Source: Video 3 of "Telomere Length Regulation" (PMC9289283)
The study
The review discusses how telomere repeats are gained and lost in mammalian cells. As part of this, telomere movement was followed in living, cultured mouse embryonic stem cells.

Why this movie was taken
It is an example of the image analysis used to measure how far individual telomeres travel. The cells express Venus-TRF1, a fluorescent telomere-binding protein (green spots); spot brightness is used as a guide to telomere length. Coloured lines are the tracks of individual spots; the paper does not explain the colours or the small dots. This is a single-panel 3D view of deconvolved image stacks, with resolution in Z much poorer than in X-Y. The axis arrows (X green, Y red) show the viewing direction, which differs between the first and last frames, so a turn of the view is not telomere movement. Cells were imaged at a fixed position over 10 min, with positions recorded every 10 s; the printed clock runs from about 0:15 to 11:04. There is no scale bar.

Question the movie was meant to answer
How do individual telomeres move in a living nucleus, and does movement differ between spots?

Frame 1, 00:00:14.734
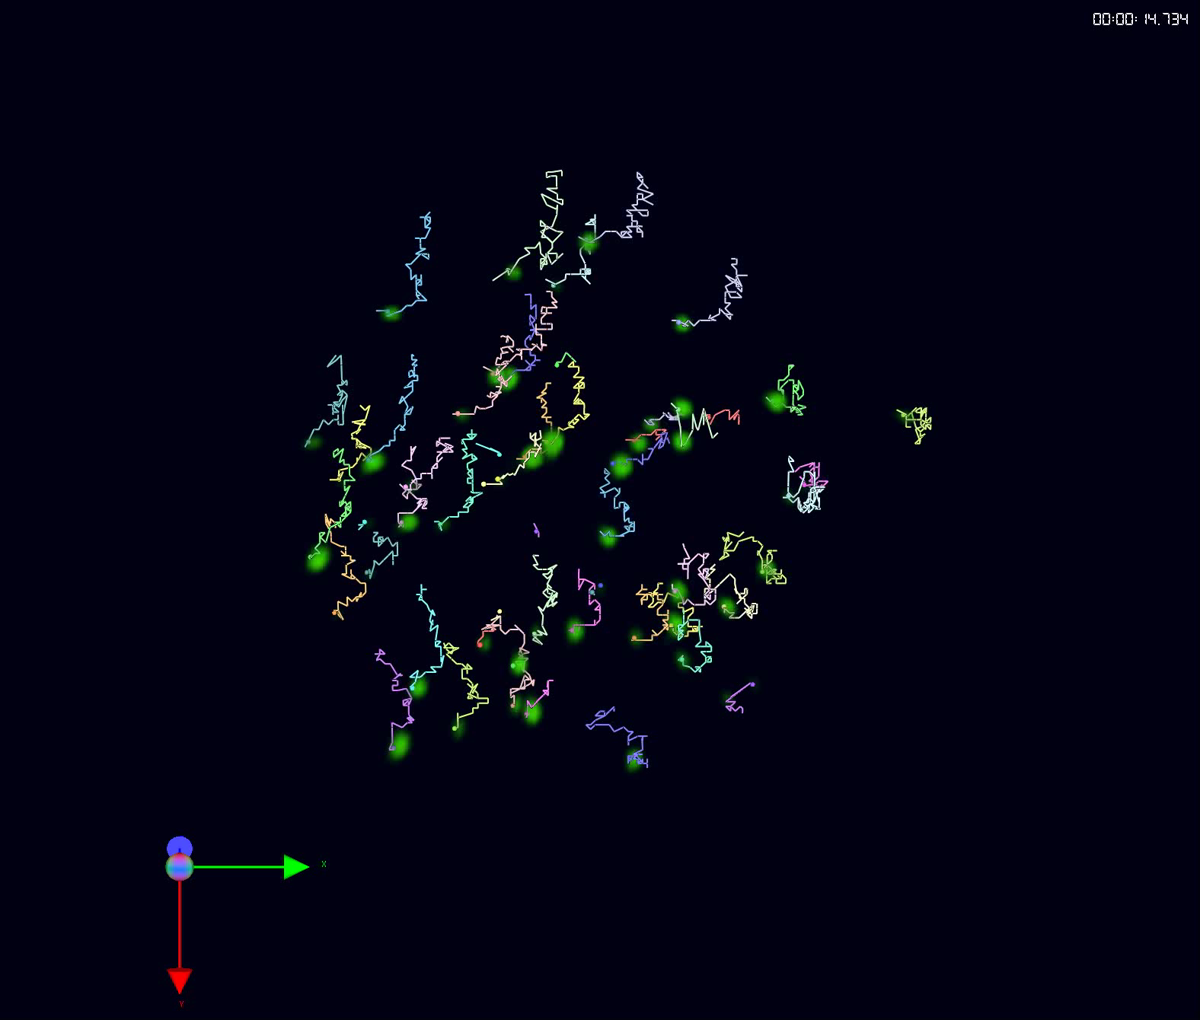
Each spot is one telomere, or several lying too close to resolve, in the nucleus of a living mouse embryonic stem cell. Venus-TRF1 binds the duplex TTAGGG repeats as part of shelterin, the complex that protects chromosome ends, so a brighter spot probably carries a longer repeat array or more than one end. A mouse nucleus has at least 80 telomeres before replication; the few dozen spots here suggest that some ends are clustered or too dim to see. In other mammalian cells, telomeres jiggle by constrained diffusion, because each is the tip of a long, crowded chromatin fibre, and they are also carried along when the nucleus drifts or turns. The experiment asks how much individual ends move, and whether they differ.

At this early time the telomeres are scattered through a roughly round territory and vary widely in brightness. Many sit at one end of a long track already drawn, so the lines seem to show paths still to come. Small, erratic steps fit local jiggling. Yet neighbouring telomeres on one side share long, similarly directed paths, while several opposite have compact, tangled ones. That pattern probably reflects nuclear rotation, drift or deformation added to each telomere's own motion, so path length alone cannot measure independent mobility.

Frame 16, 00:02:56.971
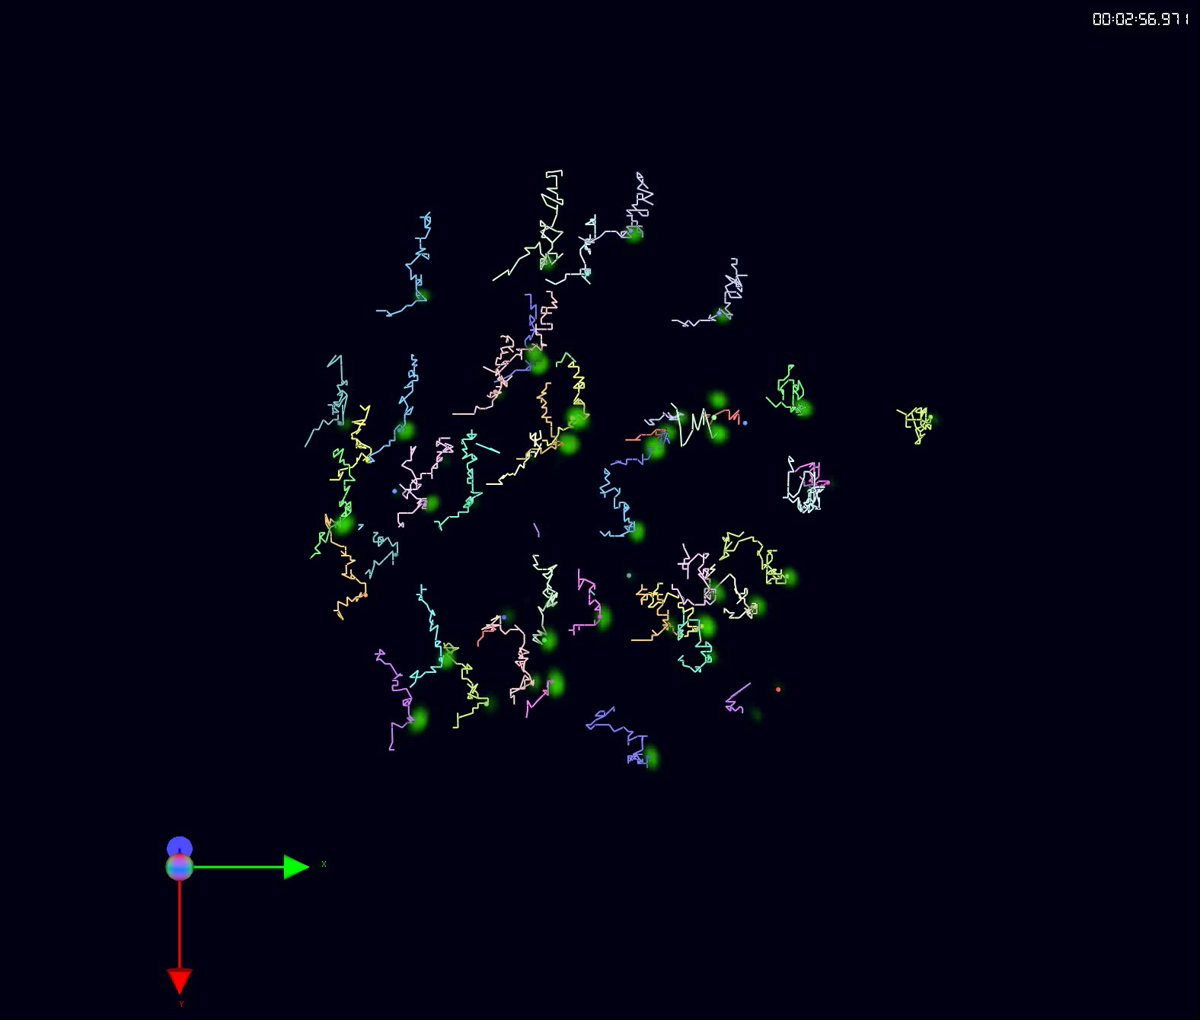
The nucleus is probably shifting and turning slightly, carrying its telomeres along with it. Nearly all of them move the same way, but unequally: those on one flank also swing upward, those opposite hardly do, and telomeres at the top travel roughly twice as far sideways as those at the bottom. The viewing axes stay fixed, and stage drift would move every telomere equally, so a clockwise rotation of about three degrees is added to the shift, perhaps through cytoskeletal forces on the nucleus or movement of the whole cell. Nearly all of the turn comes in the first minute, and most of the sideways shift in the first minute and a half; both then slow. The telomeres follow lines already drawn, confirming that the tracks run ahead of time.

Independent motion shows in neighbouring telomeres. The axis between two bright ends near the centre swings by roughly 25 degrees against the rotation, although their spacing ends only slightly wider than it began, whereas another pair nearby keeps both its spacing and its orientation. Local chromatin constraint therefore probably differs between ends, though unseen depth changes could contribute.

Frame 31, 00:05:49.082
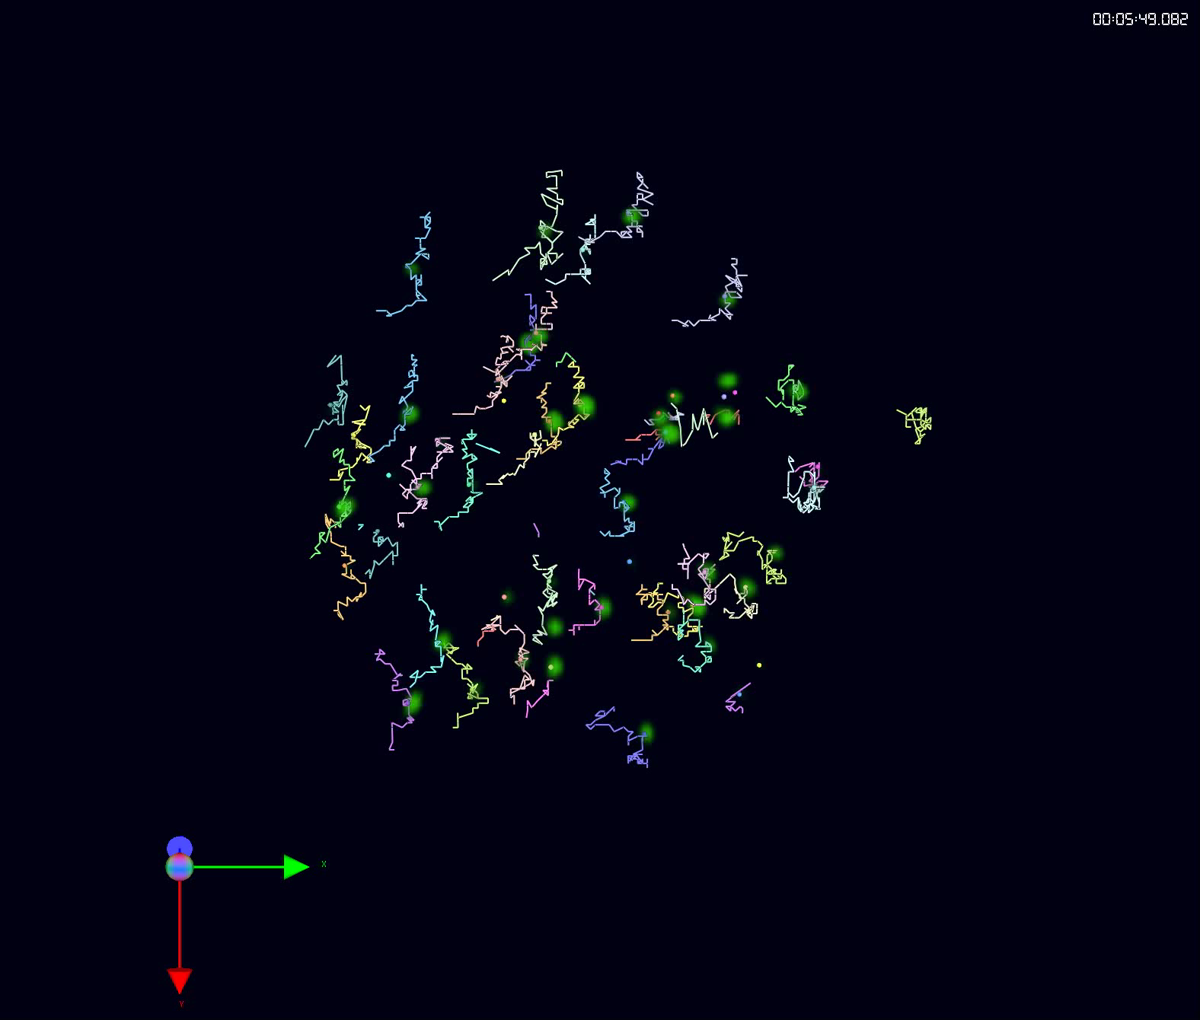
The nucleus is rocking as it drifts upward. It turns roughly two and a half degrees further clockwise between about 3:07 and 4:28, its left flank climbing while the right holds level or sinks slightly, then turns back by about two degrees as the right flank catches up. The two flanks therefore end having risen by similar amounts, with a net turn of less than one degree. Movement of the whole cell or fluctuating cytoskeletal forces could do this; stage drift could supply the shared rise but not the reversing turn.

Individual telomeres still depart from this common motion. The two bright central ends move apart by about a third until roughly 5:08, then close a little, and their axis now swings clockwise, so their earlier counter-turn was not a lasting direction. This fits chromatin fibres wandering locally within tethers. Two bright telomeres toward the right flank keep almost the same spacing, perhaps sharing a stiffer chromatin neighbourhood. The lowest telomere barely advances until the last half minute, then makes most of its upward shift, so step timing also differs between ends.

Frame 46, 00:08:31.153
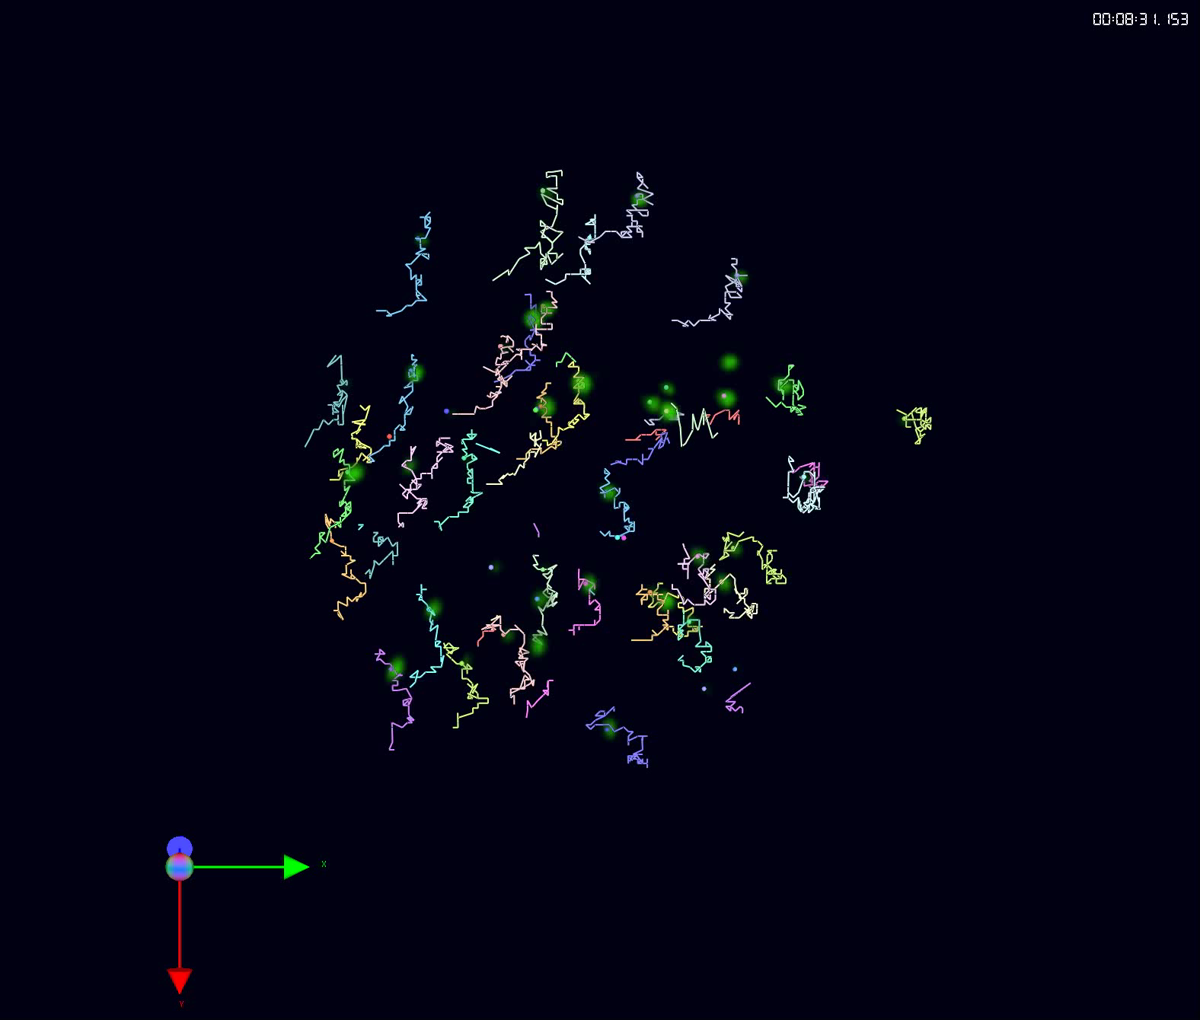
The nucleus has turned clockwise again while still drifting upward. Telomeres on the left flank rise strongly and those on the lower right hardly at all, while the uppermost shift slightly right and the lowest swing left. Both gradients fit a net turn of roughly four degrees, so much of this is one body moving, and stage drift alone cannot produce it. The turn is jerky: most of it comes in the half minute after about 6:19, about a degree is lost by 7:50 during the strongest upward drift, and it resumes after about 8:21, when much of the leftward swing below occurs. Fluctuating cytoskeletal forces might make it so.

Local motion persists on top of this. The two bright central ends first close slightly, then separate to roughly a fifth wider than before and tilt slightly against the turn, which favours tethered wandering over directed travel. The right-flank pair again keeps its spacing. Several spots have dimmed, probably through bleaching or a change in depth; minutes are too short to infer telomere shortening.

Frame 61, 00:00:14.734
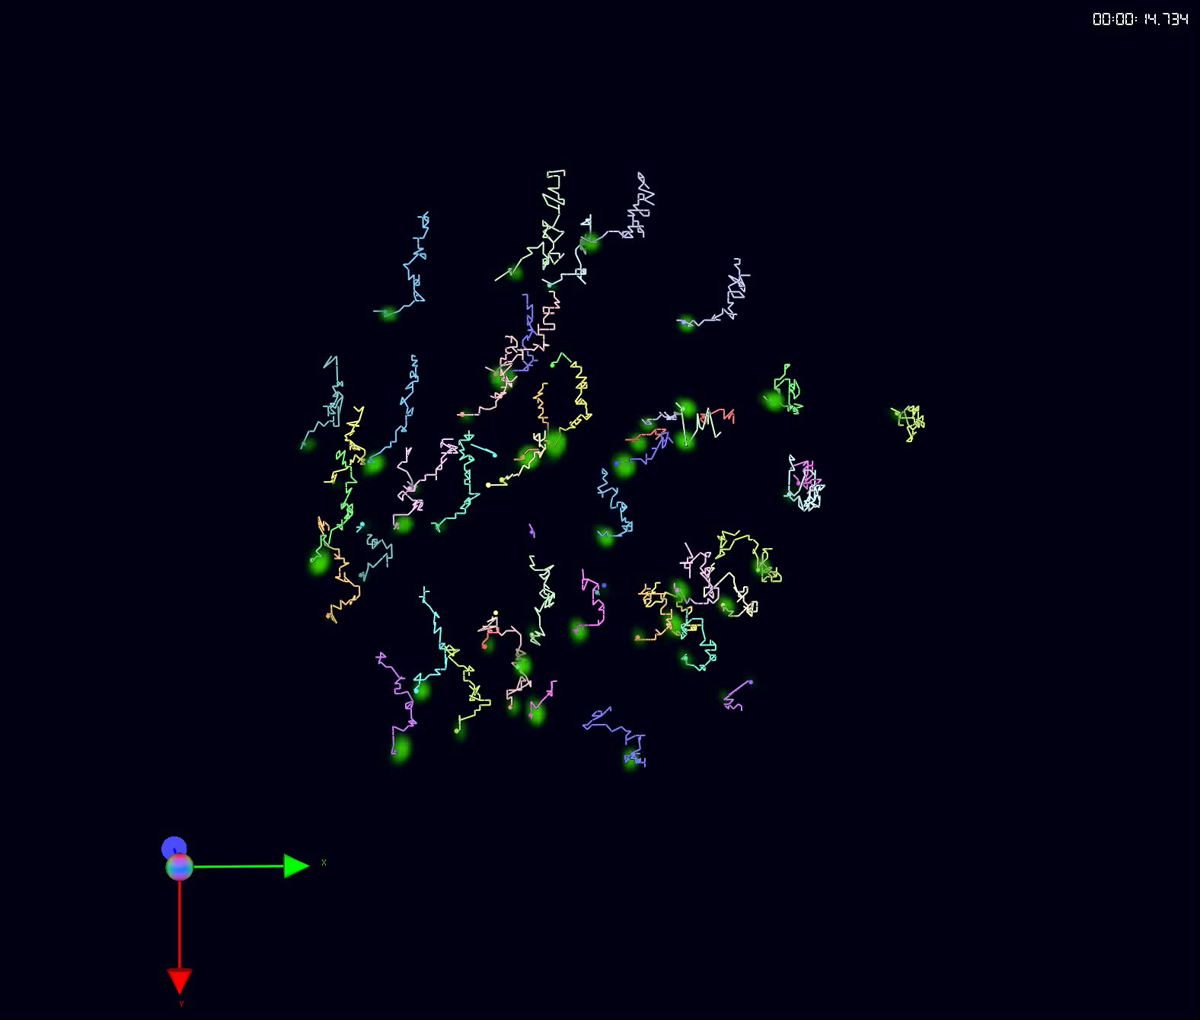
The clock has returned to 0:14 in a slightly tilted view, so the telomeres' apparent jump back is the recording starting again, not a recoil of the nucleus.

Before that, the nucleus twisted a further three degrees clockwise between about 8:31 and 9:01, the fastest turn of the recording, its left flank rising as the right sank. It then turned back by only about half of this within half a minute, and more slowly afterwards. All sides rose, the right flank about twice as far as the left, which fits a whole-cell or stage shift plus continued slow unwinding. Because earlier turns were also only partly undone, the nucleus finishes roughly eight degrees clockwise of its starting orientation: it rocks, but with a net turn.

The two bright central ends, which had been separating, came back together by more than a third, to about their starting spacing. Their return strengthens the case for tethered wandering, because a shift or rotation of the whole nucleus preserves true spacing, though changes in depth could still contribute.

Compared with the restarted view, most spots were dimmer late in the recording, when the total Venus-TRF1 signal was about half its initial value. Such widespread fading suggests bleaching, possibly with focus change, rather than repeat loss.

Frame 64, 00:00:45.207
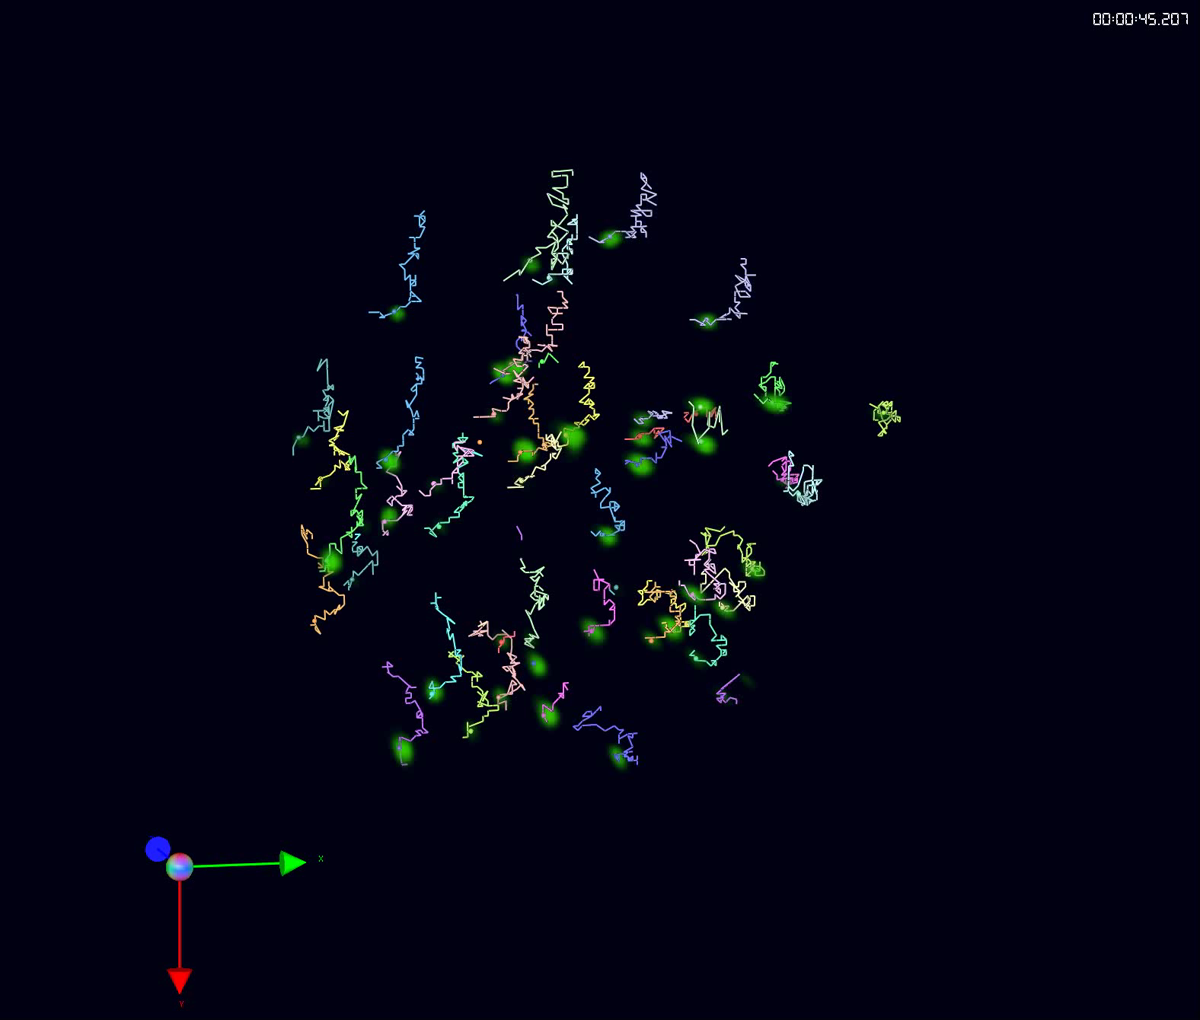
The telomeres are repeating the first half minute of the recording, and the turning view now shows that they fill the depth of the nucleus rather than lying in a sheet. Because each track is a fixed record, the sliding of whole tracks past one another is parallax. Two paths that overlapped on the right flank come apart, so they belong to ends at different depths.

The two bright central ends appear to separate sharply, but their tracks spread by about the same amount, so most of this is the view. They probably sit at different depths, which means the earlier percentage changes, measured in projection, overstate their relative change in true spacing. The two bright ends stacked toward the right flank, which kept their spacing earlier, instead stay one above the other, consistent with similar depth and perhaps a shared chromatin neighbourhood.

Genuine motion remains where telomeres advance along their own tracks: several upper ends still move sideways, matching the early nuclear shift, and the left flank climbs with the clockwise turn.

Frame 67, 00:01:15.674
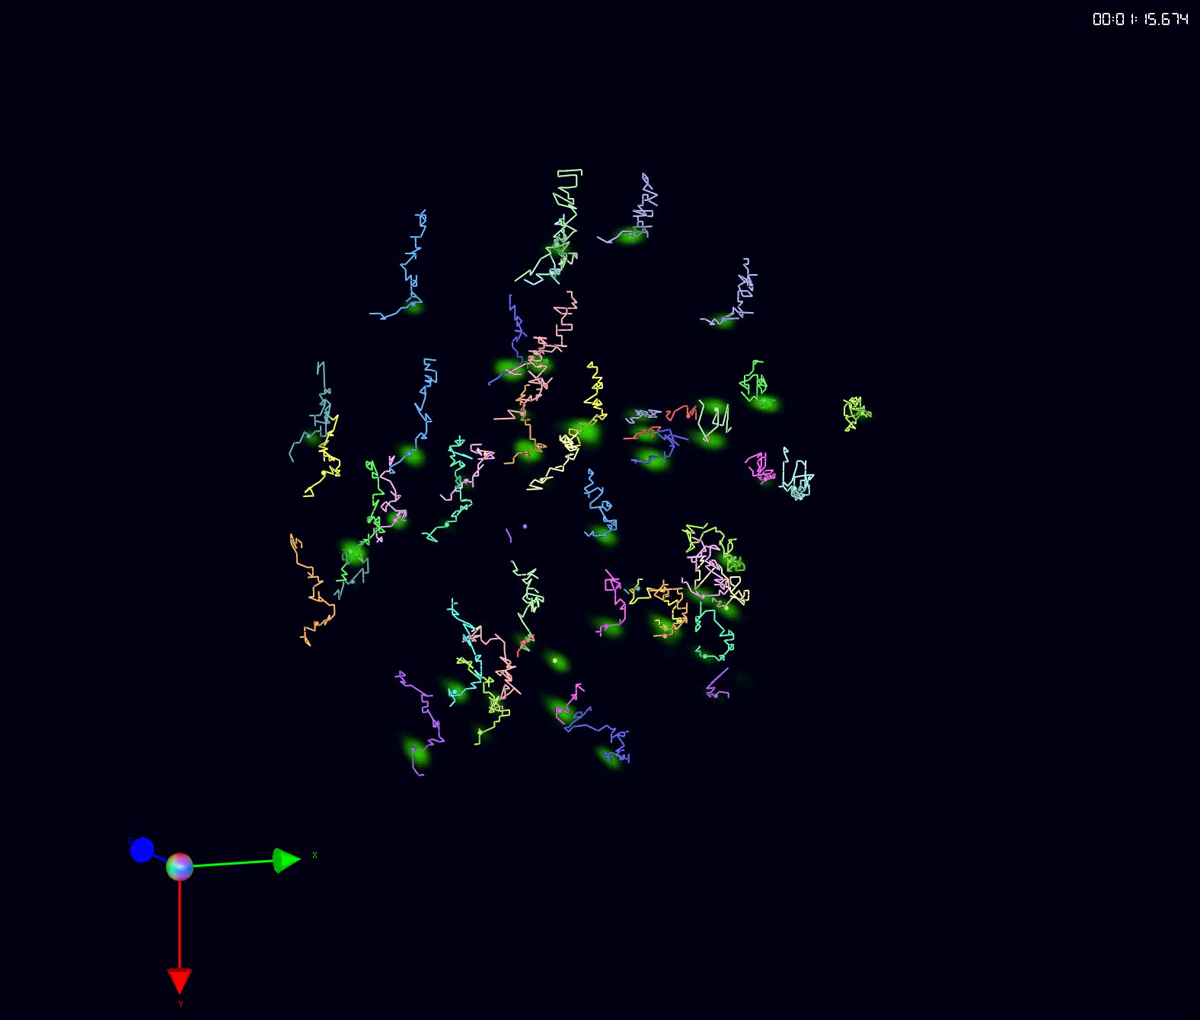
The nucleus is still carrying its telomeres through the early sideways shift with a slight clockwise turn. Upper telomeres advance along their own tracks, some nearing the bend where the paths turn upward, and bright left-flank ends climb theirs. Right-flank telomeres advance much less. This matches the first pass, so it confirms that motion rather than adding a new event.

A merged spot above the centre now resolves into two bright telomeres. Their tracks slide apart as the view turns, so these are probably separate ends at different depths, not a cluster breaking up. Projected spots can therefore hide several telomeres and mislead brightness-based length estimates.

The two bright central ends spread slightly less than their tracks, again mostly parallax. Two ends stacked just right of centre slide past each other with their tracks, so they too differ in depth, whereas the bright pair toward the right flank still stays one above the other. Their similar depth makes the steady spacing seen in the first pass more likely to be real. Oblique elongation of many spots probably reflects poor depth resolution, not stretched telomeric chromatin.

